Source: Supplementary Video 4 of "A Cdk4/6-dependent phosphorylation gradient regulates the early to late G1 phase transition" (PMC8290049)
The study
The authors tag endogenous proteins in hTERT-RPE1 cells (immortalised human retinal pigmented epithelial cells) and follow single living cells to ask what the kinases Cdk4/6 do as cells enter the cell cycle.

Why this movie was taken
Cells were held in early G1 for 48 h with the Cdk4/6 inhibitor Palbociclib, released by extensive washing and then filmed. The same field appears twice: left, H2B-eGFP (green), endogenous histone H2B, whose production is coupled to DNA replication, so its level is used to follow S phase; right, p27-mCherry (red), endogenous p27, an inhibitor of cyclin/Cdk2 complexes, used as a readout of Cdk2 activity. The printed clock runs from 00:00 to 07:00, apparently hours:minutes; about 43 distinct frames fit one every 10 min. The legend mentions 22 h of filming, so this file seems to cover only part. No scale bar is given.

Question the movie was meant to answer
After the inhibitor is washed out, do the p27 and H2B signals of individual cells change, when, and how similarly from cell to cell?

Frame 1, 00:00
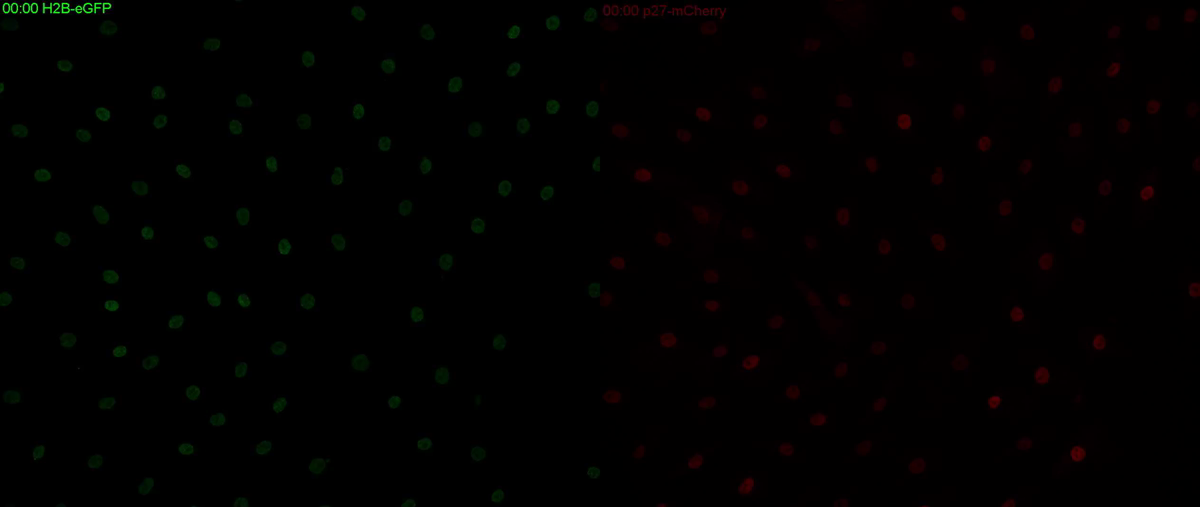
These RPE1 epithelial cells are sitting in early G1 after 48 h of Cdk4/6 inhibition, and the washout now lets them restart. In the standard view, cyclin D–Cdk4/6 phosphorylates Rb, which frees E2F to drive production of cyclins E and A. These activate Cdk2, which p27 restrains until Cdk2-dependent phosphorylation marks p27 for SCF-Skp2 ubiquitination and proteasomal destruction. Falling p27 should therefore report rising Cdk2 activity, although Cdk4/6 complexes can also bind p27. Cells make most of their H2B as they replicate DNA, so a rise in H2B should follow S-phase entry. The movie asks whether cells released together make these changes on one schedule or each on its own.

At this moment the population looks arrested: well-spaced, smooth oval interphase nuclei carry modest H2B, and no condensed mitotic chromosomes are evident. Most cells hold p27 in the nucleus, where it could restrain Cdk2, with darker patches that are probably nucleoli. p27 already differs markedly between neighbours, from bright to barely detectable, so a shared arrest has not equalised the inhibitor. Those low-p27 cells might be closer to Cdk2 activation or simply express less; one frame cannot tell. A few broad, diffuse p27-channel patches may be large, flattened cells or autofluorescence.

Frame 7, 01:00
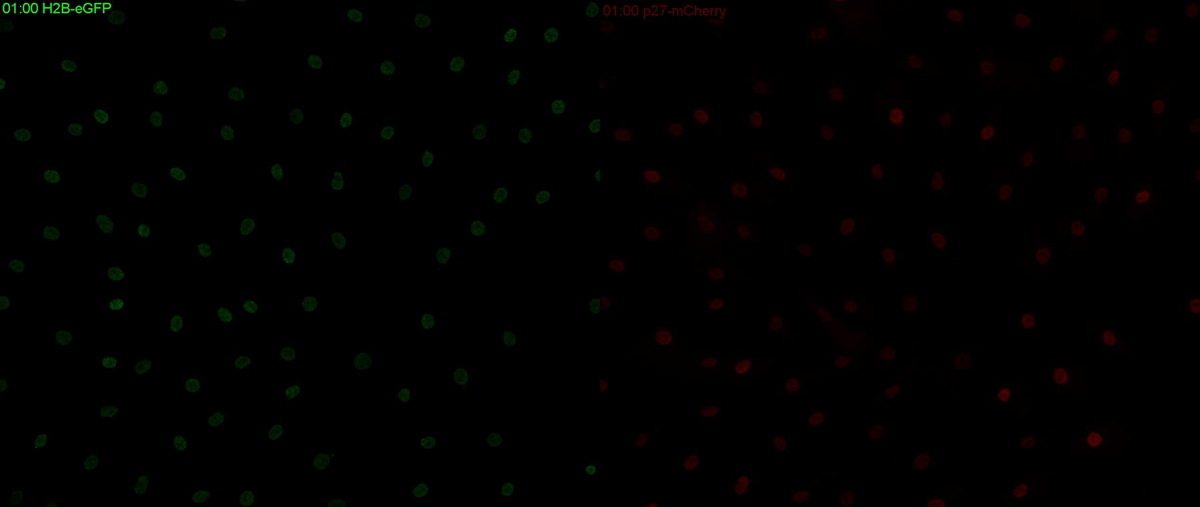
The cells remain in a G1-like state one hour into filming: neither Cdk2-linked loss of p27 nor S-phase histone production is yet apparent. The brightest p27 nuclei stay bright and their dim neighbours stay dim, while H2B shows no sustained rise. A slight p27 dip midway is shared by many cells and largely recovers, so it probably reflects focus or illumination rather than degradation.

A lag is expected even if Cdk4/6 is already active again. Rb must be phosphorylated, E2F targets transcribed, and cyclin E and probably Skp2 built up before Cdk2 can drive p27 destruction; none of these steps is visible here. The stable ranking of neighbours suggests that p27 differences are lasting properties of individual cells rather than rapid fluctuations, and the low-p27 cells have shown no head start in H2B. Nuclei shift by roughly their own width or less as the cells crawl, so arrest has not stopped motility, and none shows mitotic condensation.

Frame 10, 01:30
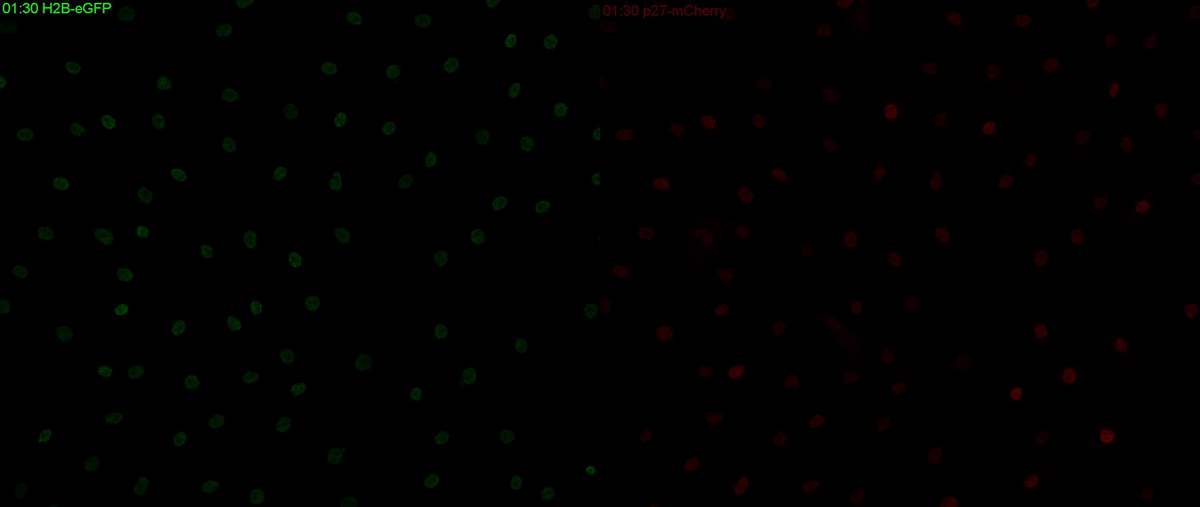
The cells still look G1-like, with no sign yet that Cdk2 has begun driving p27 destruction. Nuclear p27 is slightly fainter at 01:30 than at 01:00, but p27-rich, intermediate and p27-poor nuclei all dim together by only about 6–11%, and H2B dips with them. Two unrelated proteins falling at once in every cell points to focus or illumination rather than to p27 turnover. Cell-by-cell p27 loss would instead separate neighbours, and their order has not changed.

H2B shows no sustained rise in any nucleus, including the p27-poor ones, so nothing here indicates S-phase entry. Low p27 therefore still gives no visible head start, which fits the idea that cells must first rebuild upstream activity, probably Rb phosphorylation and cyclin E synthesis, neither of which is reported here. The cells keep crawling, their nuclei mostly shifting by less than a nuclear width, and none condenses its chromosomes.

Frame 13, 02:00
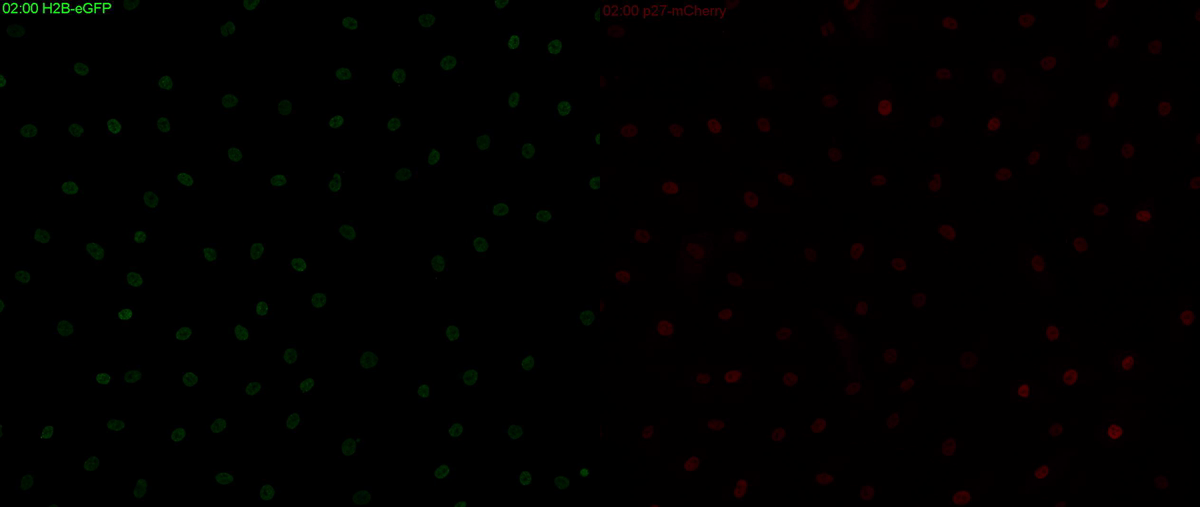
The cells still hold p27 steady two hours into filming, so Cdk2-driven destruction has not visibly begun. Rich, intermediate and poor nuclei have all recovered from the shared dip at 01:30 and sit within a few per cent of their level at 01:00. The differences between neighbours are just as stable.

A steady level means that p27 synthesis and loss remain near balance in each cell. It does not show that Cdk4/6 is still inactive. In other work, newly assembled cyclin D–Cdk4/6 complexes can bind p27 and draw it away from Cdk2; such a change of partners could leave total nuclear p27 unchanged and would be invisible here.

H2B also shows no sustained rise in high- or low-p27 cells, so there is still no sign of S-phase entry. The cells keep crawling without condensing their chromosomes.

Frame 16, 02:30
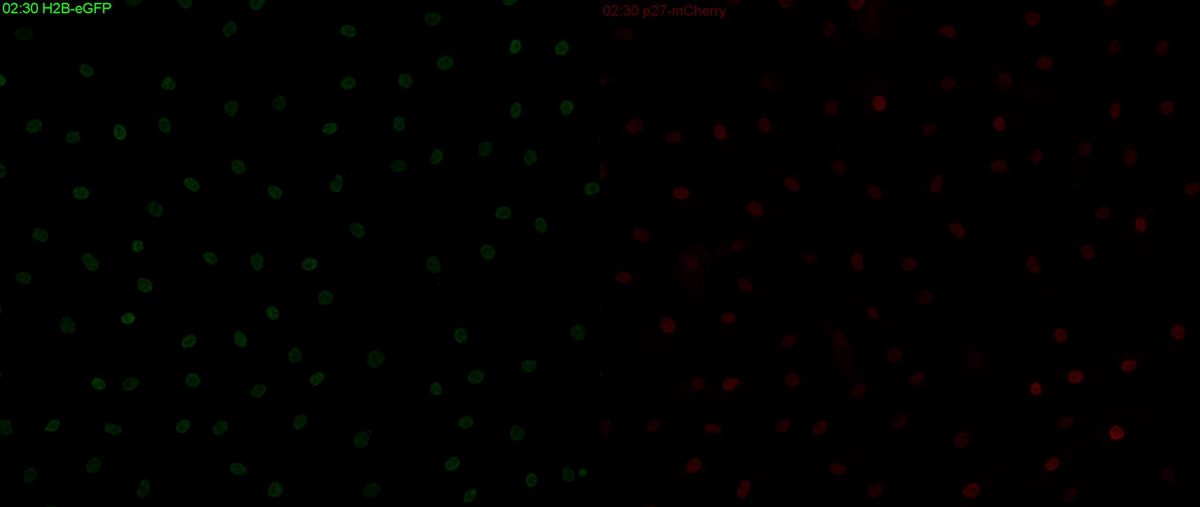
The cells still hold their p27 at 02:30, so another half hour has passed without visible Cdk2-driven destruction. The p27-rich nuclei stay clearly brighter than their p27-poor neighbours. The slightly weaker signal in a few of them is within the earlier fluctuation, and none shows a progressive loss. p27 also stays concentrated in the nucleus, sparing the probable nucleoli, so there is no sign of large-scale export to the cytoplasm, one route by which cells in other work clear p27 in G1.

H2B remains modest in both p27-rich and p27-poor cells, giving no evidence of S-phase histone production. The cells are probably still building the activity upstream of Cdk2, although Rb phosphorylation and cyclin levels are not reported here.

The cells are far from inert: they keep crawling, and some nuclei turn markedly within half an hour, probably under cytoskeletal forces. Motility therefore continues while both cell-cycle reporters stay flat.

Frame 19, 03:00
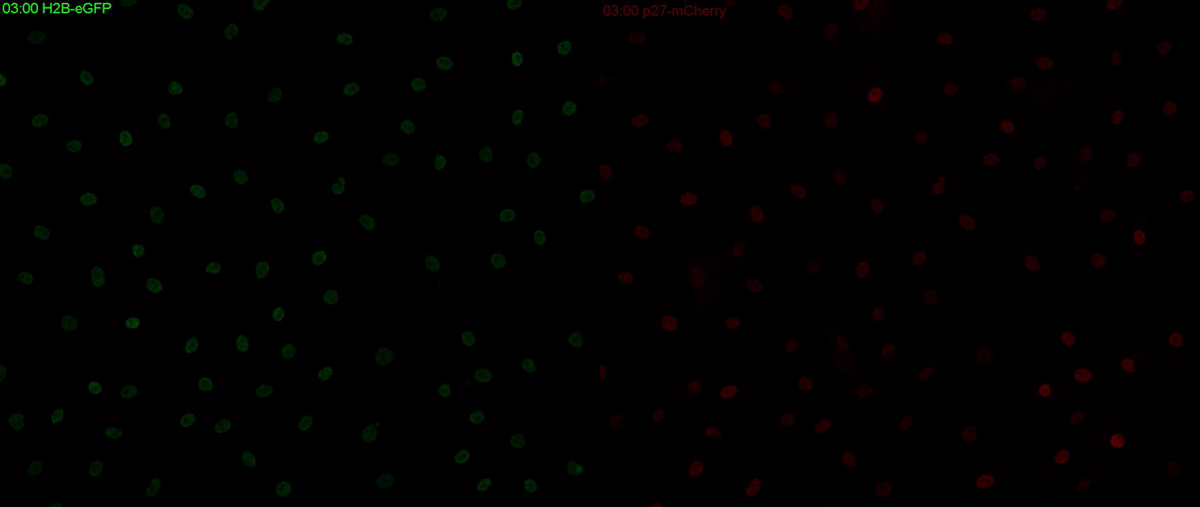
At 03:00 the cells still hold their p27, so Cdk2-driven destruction remains too weak or too early to see. Nuclei of every p27 level dimmed together by about 4–8% at 02:40, H2B dipped with them, and both had largely recovered by 03:00. Cells that differ so much in p27 would be unlikely to degrade and resynthesise it in unison, so this brief shared dip comes from focus or illumination. Each followed nucleus is back near the level it has kept for the last two hours.

The order of p27-rich and p27-poor neighbours is unchanged, and H2B has not risen in either group, so S-phase histone production is not evident. Three hours without a clear response suggests that restoring Cdk4/6 activity, if washout has already done so, does not immediately trigger p27 loss. Slow inhibitor clearance could also contribute to the delay.

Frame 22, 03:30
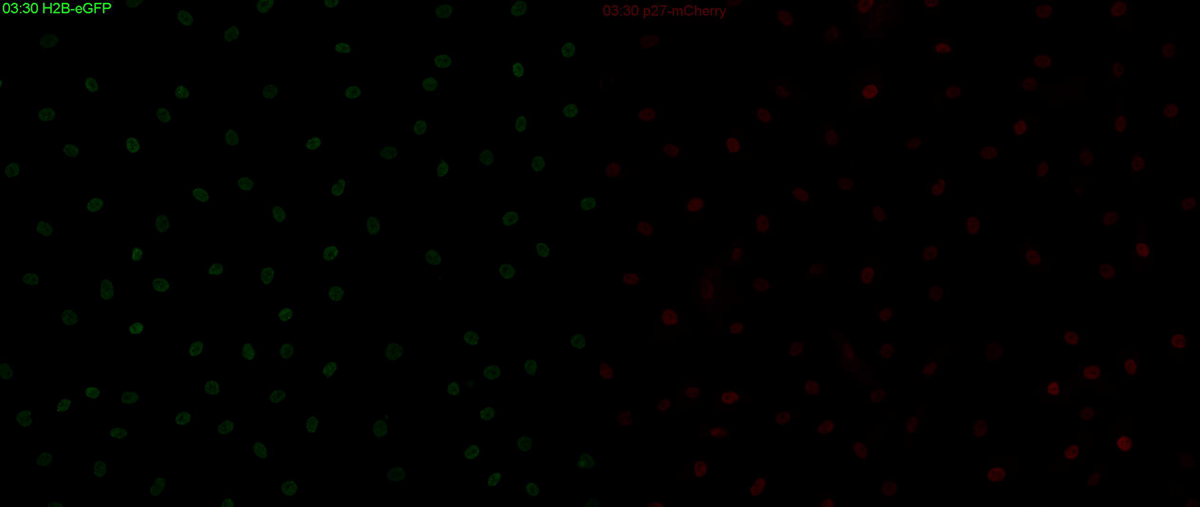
The long p27 plateau may be ending in a few cells, though most have not visibly changed. Nuclear p27 was still at its earlier level at 03:20. Its drop of about 6–8% at 03:30 is shared by rich and poor nuclei and accompanied by a small H2B dip, so much of it is probably focus.

Four of about seventy followed nuclei have nevertheless lost nearly a fifth of their p27 since 03:00, one of them p27-rich, while their H2B fell only by a few per cent. A loss that differs between neighbours, and between the two markers, is what the first cells to tip from p27 synthesis toward degradation would produce. The change is close to the earlier fluctuation, so this is a hint rather than a secure onset.

Almost all cells keep their rank. H2B rises in no cell I can follow, including the p27-poorest, so there is still no sign of S-phase histone production.

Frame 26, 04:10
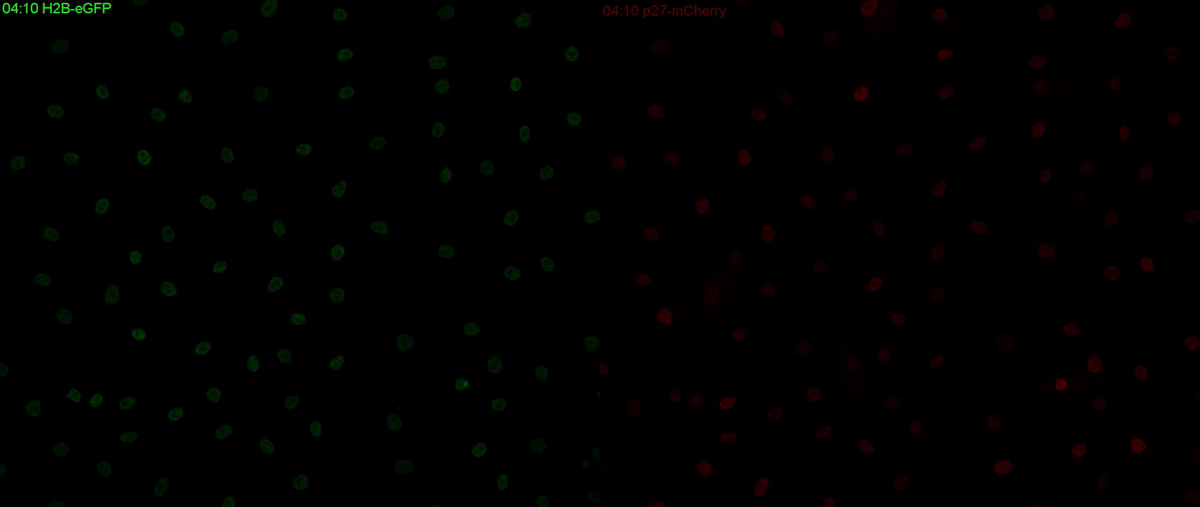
The cells are now losing p27 at different rates, the first pattern here that looks like cell-by-cell turnover. The typical nucleus holds about 90% of its earlier p27, but individual nuclei range from undiminished to about 70%. One p27-rich nucleus has lost about a third since 03:00 while neighbours barely change. Bleaching or focus would remove a similar fraction everywhere. The fall is gradual rather than switch-like, which fits other work in which Cdk4/6 inactivates Rb and Cdk2 activity then climbs slowly (PMC9546874), although Cdk2 itself is only inferred here.

H2B is not rising across the population, so p27 loss is beginning ahead of obvious S-phase histone production. One small p27-rich nucleus stays bright. It has been this compact since the start, so new compaction is not concentrating its p27. Its bright H2B spot is a separate body that approached over the last hour and now overlaps it. At the field edge, a p27-poor nucleus crawls out of view intact, leaving behind an H2B-positive body that was already there.

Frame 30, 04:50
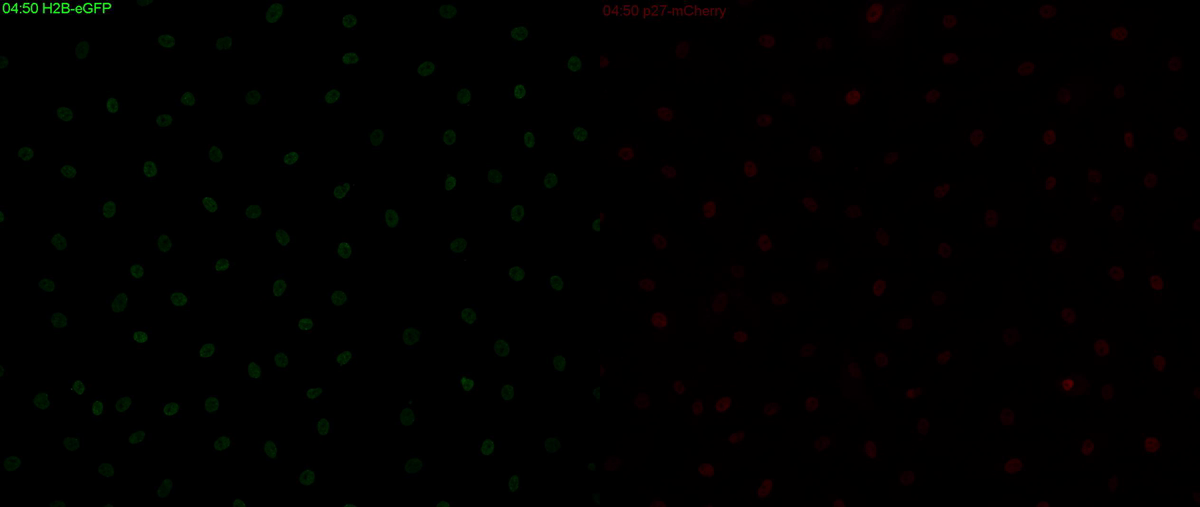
The cells continue to lose p27, and they are drawing apart as they do. Over these 40 minutes the typical nucleus drops by about 13%, but some lose less than a tenth while about one in five loses more than a fifth. Nuclei now span roughly 60–90% of their plateau. Cells that best hold their p27 also dim in the last ten minutes, in both reporters, so part of the fall is focus or illumination. The unequal remainder is probably real degradation outpacing synthesis, with each cell on its own schedule. It is a slope over tens of minutes, as expected if Cdk2 activity builds gradually.

H2B dips with that shared change in most nuclei, so a slight rise could be hidden. One nucleus that has lost nearly half its p27 is slightly brighter in H2B despite the dip, which may be the earliest hint of S phase.

The compact nucleus stays bright. The diffuse p27-channel signal beside it, in the area from which the H2B-positive body came, may be debris or another cell's body rather than its own cytoplasm.

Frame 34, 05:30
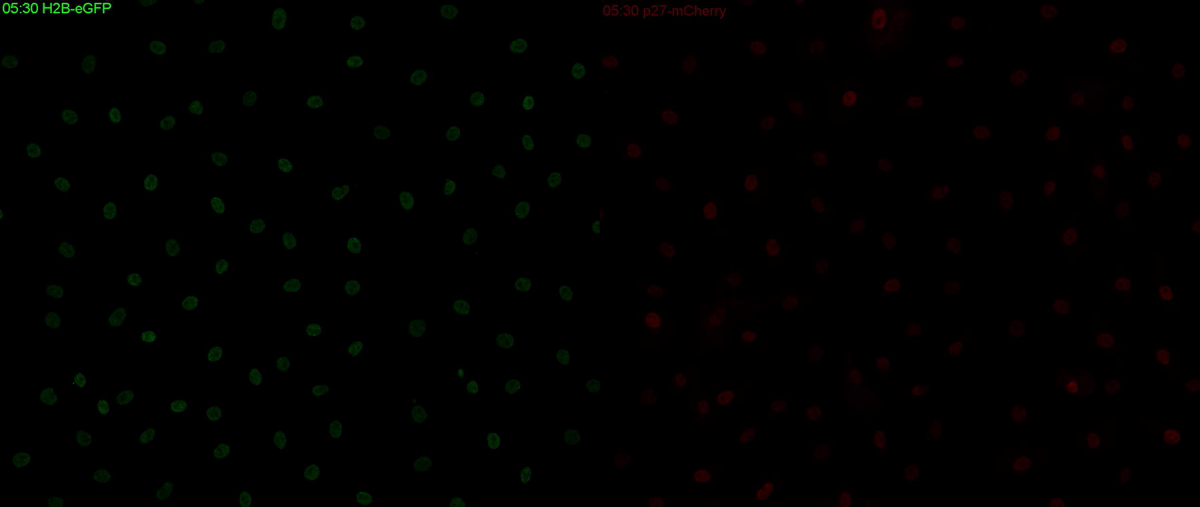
The cells split visibly in their p27 behaviour. As the shared dip near 05:00 recovers, p27-holding nuclei return to their earlier brightness, while others keep falling; the range is now from about half of the plateau to all of it. Close to half of the nuclei I follow are more than a fifth below the holders. Neighbours imaged together cannot bleach so unequally, so p27 is being removed in some cells and kept in others. The old ranking is loosening, because some initially p27-rich cells are among the fallers.

H2B recovers from the same dip in most nuclei, and in a handful it now exceeds its earlier level by more than a fifth. Several of these have lost p27, so the first cells are probably starting S-phase histone production after Cdk2 activation.

The compact cell fades only by about a tenth as its H2B-positive neighbour body separates, so it is not the first responder. One lobed nucleus keeps its small side lobe throughout, so this is a stable nuclear abnormality rather than division.

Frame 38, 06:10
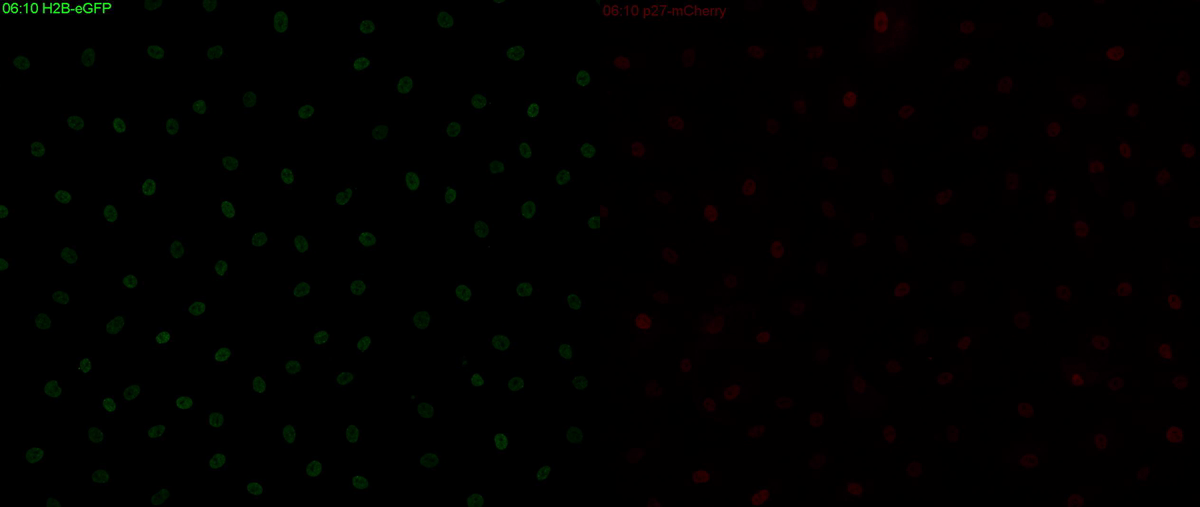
Most cells are now degrading p27 faster than they make it, and a minority are beginning S-phase histone production. Both reporters dip at 06:00 and recover by 06:10, which is focus or illumination, but beneath it p27 keeps falling cell by cell. The typical nucleus is near 70% of its plateau and the lowest tenth are below half, while holders stay at their original level. Because these holders sit in the same illumination, bleaching cannot explain the others' loss; Cdk2-driven destruction is the probable cause.

H2B has risen by more than a fifth in about one nucleus in five, chiefly in cells that have lost much of their p27, and stays flat in those that keep it. That association fits Cdk2 activation leading into DNA replication. Low starting p27 is not what matters: the early risers include cells that began p27-rich.

The compact cell also loses about a quarter of its p27. The H2B-positive body beside it fades almost completely while that nucleus stays intact, so it was a fragment breaking down or leaving focus, not part of a division.

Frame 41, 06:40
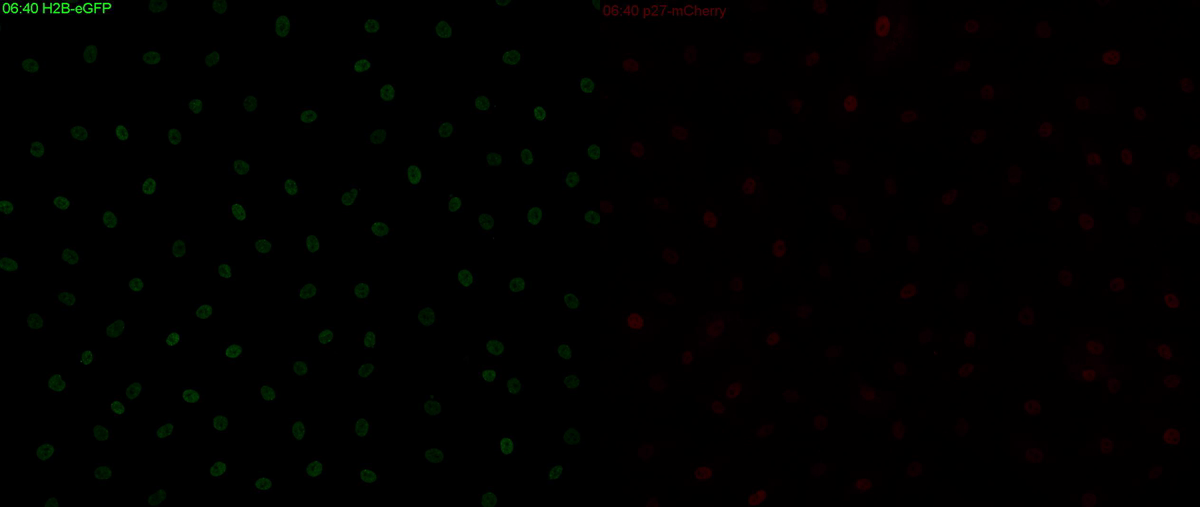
The cells keep clearing p27, and the spread between neighbours widens further. In half an hour the typical nucleus loses about another eighth, reaching about 60% of plateau. Fast losers drop by a quarter and holders do not change. The compact, formerly p27-rich nucleus falls by about a third, making it one of the clearest cases of a cell leaving high p27 behind. Its decline takes place over tens of minutes, so even in single cells the loss is a slope rather than an abrupt collapse.

H2B is now at least a fifth above its earlier level in over a third of the nuclei I follow, mostly those that have lost p27, so histone production and probably DNA replication are under way in a growing minority. Cells that were p27-poor from the start have no clear advantage; it is the fall in p27, not its initial level, that goes with the H2B rise.

A faint H2B-positive dot keeps close company with one large, dim nucleus that has kept its p27 and gained no H2B. It could be a micronucleus or attached debris, and the nucleus shows no sign of division or death.

